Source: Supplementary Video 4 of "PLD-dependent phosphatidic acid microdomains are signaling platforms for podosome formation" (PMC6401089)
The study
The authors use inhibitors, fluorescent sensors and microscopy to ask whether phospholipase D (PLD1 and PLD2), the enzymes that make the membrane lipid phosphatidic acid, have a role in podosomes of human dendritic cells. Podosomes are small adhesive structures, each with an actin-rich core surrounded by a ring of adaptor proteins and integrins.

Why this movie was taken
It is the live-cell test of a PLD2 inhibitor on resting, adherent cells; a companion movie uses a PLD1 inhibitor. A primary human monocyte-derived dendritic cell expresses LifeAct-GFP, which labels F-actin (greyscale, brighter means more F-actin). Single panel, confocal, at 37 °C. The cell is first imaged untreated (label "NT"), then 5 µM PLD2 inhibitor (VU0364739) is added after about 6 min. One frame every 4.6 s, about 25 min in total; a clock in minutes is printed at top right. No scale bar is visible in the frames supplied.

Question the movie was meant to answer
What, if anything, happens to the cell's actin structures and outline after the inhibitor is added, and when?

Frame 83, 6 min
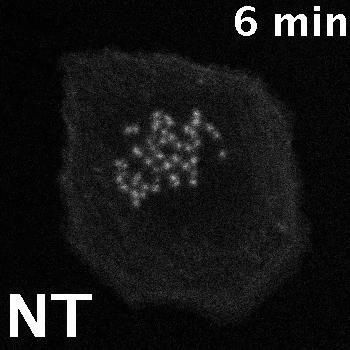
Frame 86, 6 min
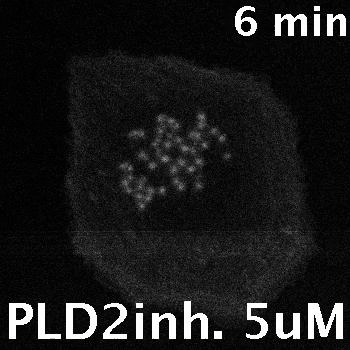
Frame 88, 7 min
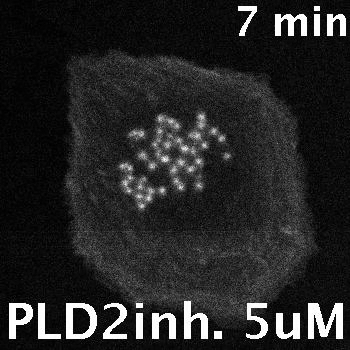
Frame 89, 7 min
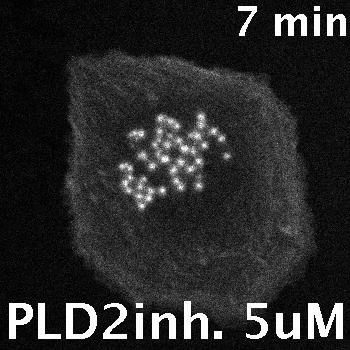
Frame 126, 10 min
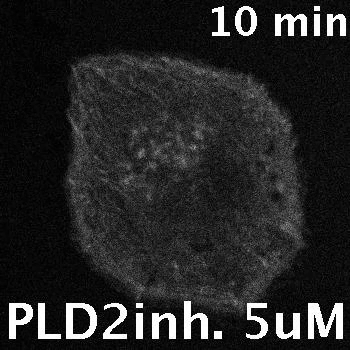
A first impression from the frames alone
After a short lag, nearly all cores lose F-actin together and in place within about two minutes. Seen: the cluster is intact at the label change and at 7 min. Most cores then dim together between about frames 101 and 119, without sliding away or clearly broadening, while the meshwork and cortex persist. Before the drug, cores in this cell faded individually, a few at a time. Inference: blocking new core formation alone would empty the cluster at the staggered pace of normal turnover. Synchronous dimming instead points to failed maintenance inside existing cores, or to a shared signal such as contractility, calcium or a membrane lipid crossing a threshold. The lag then collapse is more informative about mechanism than the endpoint.

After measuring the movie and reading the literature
Drugged cell's podosomes fade together, not one-by-one
In one dendritic cell given a PLD2 inhibitor, 37 of 39 actin-rich adhesion dots dimmed by more than half within two minutes of each other and in place, faster than this cell's normal turnover, but a second drugged cell from the same paper lost its dots gradually, so the synchrony is shown in one of two cells.

In this one dendritic cell the podosome cluster does not empty core by core. After PLD2 inhibitor, 37 of 39 cores fell below half their brightness within 115 s of frame 99, against 9-15 of 48-50 in two pre-drug windows; fixed or tracked positions and five detection thresholds agree. Half-times lie within an interquartile range of 28 s, or 37-44 s by a second definition. Fade time does not depend on position or brightness, and the cores stay in place. The surrounding meshwork brightens by about as much as the cores lose, which argues against bleaching; a focus drop is unlikely, but there is no z-stack.

What speaks against a general claim comes next. The only other PLD2-inhibitor cell opened, in TIRF, lost its podosomes gradually and by region: 15 of 73 halved within 115 s. That test is itself imperfect, since its actin signal drops by 30% in one frame at addition, hiding whatever happened in the gap. In fixed cells about half still have podosomes at 10 min. n-Butanol is intermediate, 88 of 164. PLD1 inhibitor, with a similar addition gap, and t-butanol give 44 of 146 and 18 of 83, but there is no live vehicle movie.

The first reader's main inference holds for this cell: blocking formation alone would have taken about 12 min at its own pre-drug rate. Because podosome actin exchanges with a half-time of 13 s, failed maintenance of existing cores is the simplest account. It remains inference. Cytochalasin D is reported to leave DC cores intact, so a plain stop in polymerisation is not assured. A contractile change is a real rival: fibres align, the cell shrinks slightly, and the paper's Fig. S3b shows a smaller mean area at this dose. Lipid, calcium, myosin, specificity and threshold are untested here.

The lag carries no mechanistic weight. The movie is a running mean of about five frames with about three blanks at addition, and one minute includes mixing.

The paper prints this cell in Fig. 2c, catching the uniform dimming at 8 min, and concludes that PLD2 controls podosome maintenance. Figures 7, S1, S3 and S8 were also viewed; none plots onset spread for the inhibitor. Rapid global podosome loss is known for PGE2 and nocodazole. What remains new is per-core timing in a single cell.

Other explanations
1. Blocked formation with unchanged turnover: <5% for this cell. The pre-drug rate needs about 12 min to lose 82%; observed about 2 min.
2. Contractile switch (PGE2-like, RhoA-ROCK): about 0.3, may be the means of failed maintenance. For: left fibre alignment 0.29 (f93) to 0.38 (f113), area 54.7k px (f93) to 52.5k (f127) to 48k (f201); Fig. S3b shows mean area at 5 uM PLD2-inh about 213 versus 282 in control, reported as not significant (my reading of the bars). Against: no myosin readout; a second alignment measure is noisy (0.225-0.33 before the fade, 0.28-0.365 during it), and lost cores could feed or unmask fibres.
3. Focus drop: about 0.07. For: meshwork sharpens and brightens in the same frames, no z-stack. Against: fade is gradual and comes after the 4-5 px stage shift at addition, profile keeps shape, no return in 18 min.
4. Bleaching or display scaling: <2%; meshwork rises while cores fall.
5. Addition or vehicle shock: about 0.1; one PLD1-inhibitor cell argues against, no live DMSO movie.
6. Off-target action at 5 uM: about 0.2, untested; Fig. 2b shows no effect at 0.1 and 1 uM.
The percentages overlap and are judgements.

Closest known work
Nearest: PMC6401089 (opened; source): same cell and loss, read as PLD2-dependent maintenance; what is left as new is only the per-core timing and the comparison with pre-drug turnover, in one cell.
PMC4179490 (opened, passages): mouse DC core lifetime 196 s, actin FRAP 13 s, LPS/PGE2 loss scored at 30 min; baseline, but the passages read give no per-core synchrony.
PMC7907432 (opened, passages): PGE2 dissolves human DC podosomes through EP2/EP4, cites cAMP-PKA-RhoA; fixed at 10 min.
PMC5062568 (opened, passages): nocodazole 'global podosome dissolution' in LifeAct DCs; cytochalasin D leaves cores intact; different drugs.
PMC10202956, PMC5802837, PMC8034102: search abstracts only (collective podosomes; LSP1 and oscillation; FIPI blocks EGF-induced calcium).

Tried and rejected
- Wave or edge-to-centre order: none.
- Comparing 80-to-20% durations (23 s pre-drug, 87 s post): dropped, because drug-phase cores keep a residue near 20-30% and pre-drug values approach the averaging limit.
- Bottom-edge sharpness jump after f88: the printed label.
- Brightness jump after the addition gap as a drug effect: a second blank at f217-223 gives a similar jump (33 to 39).
- Area at f316: mask failure.
- Video 7 as a clean negative: rejected. Its actin mean drops 26.5 to 18.4 in one frame (f126-127) at the addition gap, from refocus, time lost or real loss; f132 as reference misses that part. Its pre-drug window (8/92 in 115 s) shows only modestly faster loss after drug (15/73).
- Raw counts in the butanol movies: threshold-sensitive, trends only.

